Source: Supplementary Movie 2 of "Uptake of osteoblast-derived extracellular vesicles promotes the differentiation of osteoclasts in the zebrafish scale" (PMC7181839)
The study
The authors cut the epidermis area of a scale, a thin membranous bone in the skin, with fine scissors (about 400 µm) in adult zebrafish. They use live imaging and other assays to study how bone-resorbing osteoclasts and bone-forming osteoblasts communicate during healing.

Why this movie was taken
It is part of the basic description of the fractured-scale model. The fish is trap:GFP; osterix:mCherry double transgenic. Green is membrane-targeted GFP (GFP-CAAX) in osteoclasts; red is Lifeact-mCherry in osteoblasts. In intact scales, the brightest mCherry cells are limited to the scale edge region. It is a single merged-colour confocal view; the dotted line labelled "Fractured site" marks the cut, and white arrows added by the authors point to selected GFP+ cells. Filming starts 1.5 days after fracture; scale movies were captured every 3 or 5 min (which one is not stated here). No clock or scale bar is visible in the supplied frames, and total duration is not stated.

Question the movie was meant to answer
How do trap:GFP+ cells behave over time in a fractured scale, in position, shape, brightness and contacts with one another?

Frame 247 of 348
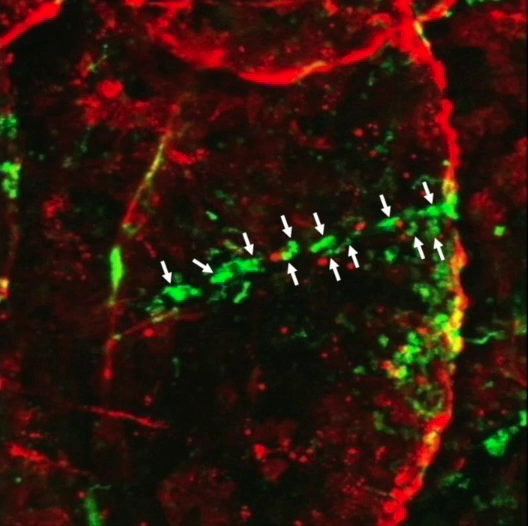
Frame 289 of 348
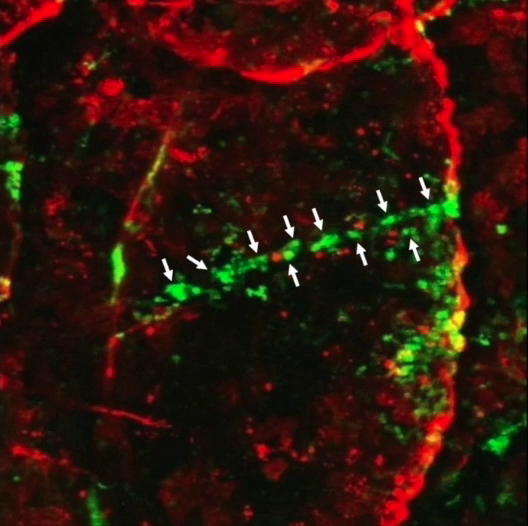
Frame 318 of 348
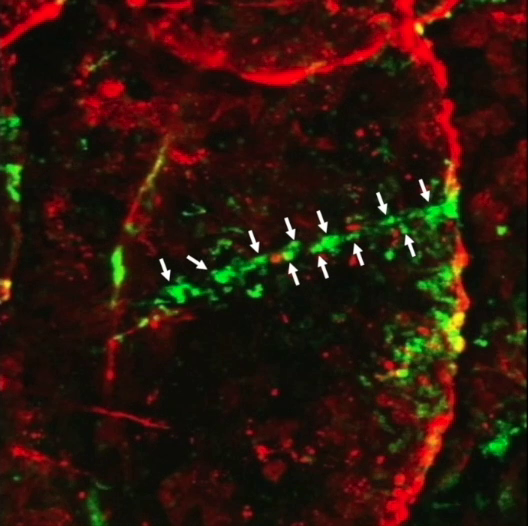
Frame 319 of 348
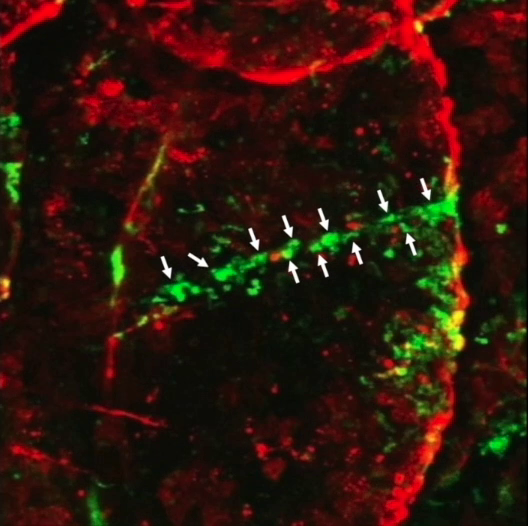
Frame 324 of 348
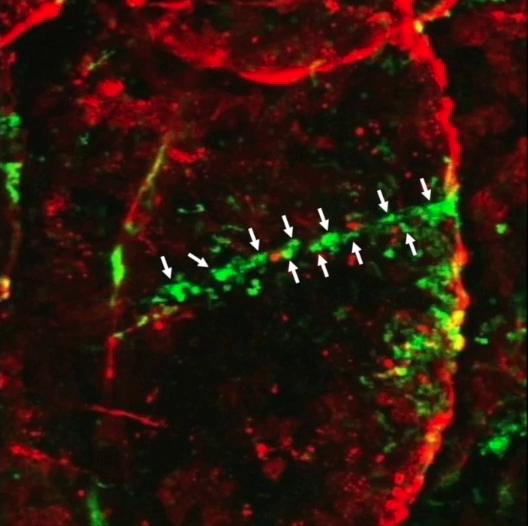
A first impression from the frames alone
A trap:GFP+ lobe acquires lasting mCherry signal while the adjoining mCherry+ body acquires GFP. Seen: up to about frame 219 the GFP+ cell and the mCherry+ body touch but keep separate signals. From about 238-247 the lower lobe carries both markers and keeps them to the end, and the mCherry+ body becomes more mixed. Inference: the osteoclast may take up osteoblast material, engulf part of a dying osteoblast, or wrap a thin sheet around it. The mixing runs in both directions, which fits wrapping or interlocking membranes at least as well as one-way uptake. Osteoclast uptake of osteoblast vesicles is reported in fractured scales [PMC10879286]. A merged view cannot exclude stacking in depth.

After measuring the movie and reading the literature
Touching green and red bone cells become mixed
At a cut in a fish scale, one end of a single green bone-resorbing cell gains a lasting red signal beside a red bone-forming body, which slowly turns greener; the flattened movie cannot show whether material moved between them or they merely overlap.

The tests that would settle this, single z-planes or seeing the lobe leave with its red signal, cannot be run: the authors say most images are Z-projections and the pair never separates.

What is seen is one event. Midway along the cut, a GFP+ osteoclast lies against a round mCherry+ body. Each image is repeated six times, so the finding covers about 20 of 58 real time points. At t34-40 a red tail from the body reaches the green end; at t41 the red becomes two adjoining objects, the body and a round green-and-red lobe. Lobe red rises from 61-85 to 155 and stays at 110-155, while the upper part of that cell stays at 37-62. Body red area falls from 133 to 99 px, though it was already falling before, and registered total red drops about 10%. The body's green rises from about 40 to 72-88 while two neighbouring red bodies stay near 30.

How unusual is it? Of 12 red bodies tracked, five touched bright GFP and one gained a lasting mixed lobe. The other contacts were brief, so this does not show that lasting contact usually fails to mix. Sliding red against green gave overlaps of at least 15 time points in 11 of 30 shifts. Those trials are not independent, but persistence cannot be used against stacking in depth.

I therefore rank partial uptake first only narrowly (35%), then stacking (30%) and wrapping or interlocking membranes (28%). Uptake is favoured by the red tail, the division of the red object, and the paper's own demonstrations. In Movie 5 a yellow particle leaves with the GFP+ cell, the separation missing here. Movie 6 is a caution: a red body sits beside, over and then at the rim of a GFP+ cell. The "both directions" part is weaker: the later green step coincides with another GFP+ cell arriving, and another red body also grew greener without a lobe.

The paper already reports osteoclasts taking osteoblast material and mCherry+ cells holding GFP+ fragments. It does not mention this pair. What remains is one cell-scale example, about 10 um by a rough calibration, against particles mostly of 0.6-1.5 um. It is real in the image, unproven as transfer, and of modest interest.

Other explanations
1) Stacking in depth, about 30% (raised). For: the authors say most images are Z-projections; 11 of 30 shifted overlays gave overlaps of >=15 time points, 7 of 30 with onset during the movie; in Movie 6 a large red body sits beside, over, then at the rim of a GFP+ cell. Against: the red division coincides with the lobe's onset. The shifted trials are not independent, many reuse this same pair, and they ignore the reduced red that the display shows in bright green pixels, so 11 of 30 is not a calibrated probability.
2) Wrapping or interlocking membranes, about 28%. For: both signals change and the body's first green step (43 to 57, t39-41) falls with the lobe's onset. Against: no green rim is resolved; the later green step coincides with another GFP+ cell; one other body also grew greener.
3) A separate double-positive cell at the lower end, about 5%. For: other double-positive blobs exist late. Against: the lobe looks continuous with the green cell at t39-42.
4) Codec, bleed-through or saturation, about 2%. Against: most equally bright green pixels are not red. It may explain the thin yellow edge at t34-38.

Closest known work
Nearest, opened: PMC7181839, the source. Same fish and injury; osteoclasts engulf mCherry+ osteoblast particles (mostly 0.6-1.5 um, a minority over 2 um), and some mCherry+ cells contain GFP+ fragments. Left as new: only a single time-lapse example in which both partners of one pair change colour and the mixed region is about 10 um by a rough calibration.
PMC10879286 (passages opened): same lines; restates the 2020 uptake result, not an independent demonstration.
PMC5775424 (passages opened): mouse intravital osteoblast-osteoclast contact with 3D colocalisation; no material transfer in passages seen.
PMC7657398 (passages opened): medaka macrophages touch osteoblast progenitors, become osteoclasts, and other macrophages engulf dying osteoclasts; different cargo.
Not opened (search results only): PMC8873258 (osteoblast vesicles), PMC12698451 (macrophages engulf apoptotic osteoblasts), PMC7956485 (review calling trogocytosis bidirectional).

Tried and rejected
Rejected: bleed-through as the main cause; movie-wide green gain; drift, shifts under 4 px; repeated frames, removed. Mostly rejected, 7 readable time points only: radial blur from the lobe. Not rejected: stacking in depth. Withdrawn: my argument that persistence, or the neighbours' lack of a lobe, counts against stacking; the neighbours' contacts lasted at most 6 time points. The lobe tracker was unsteady before t41 (t31 and t40 fell on edges). Size rests on the nominal 400 um cut.

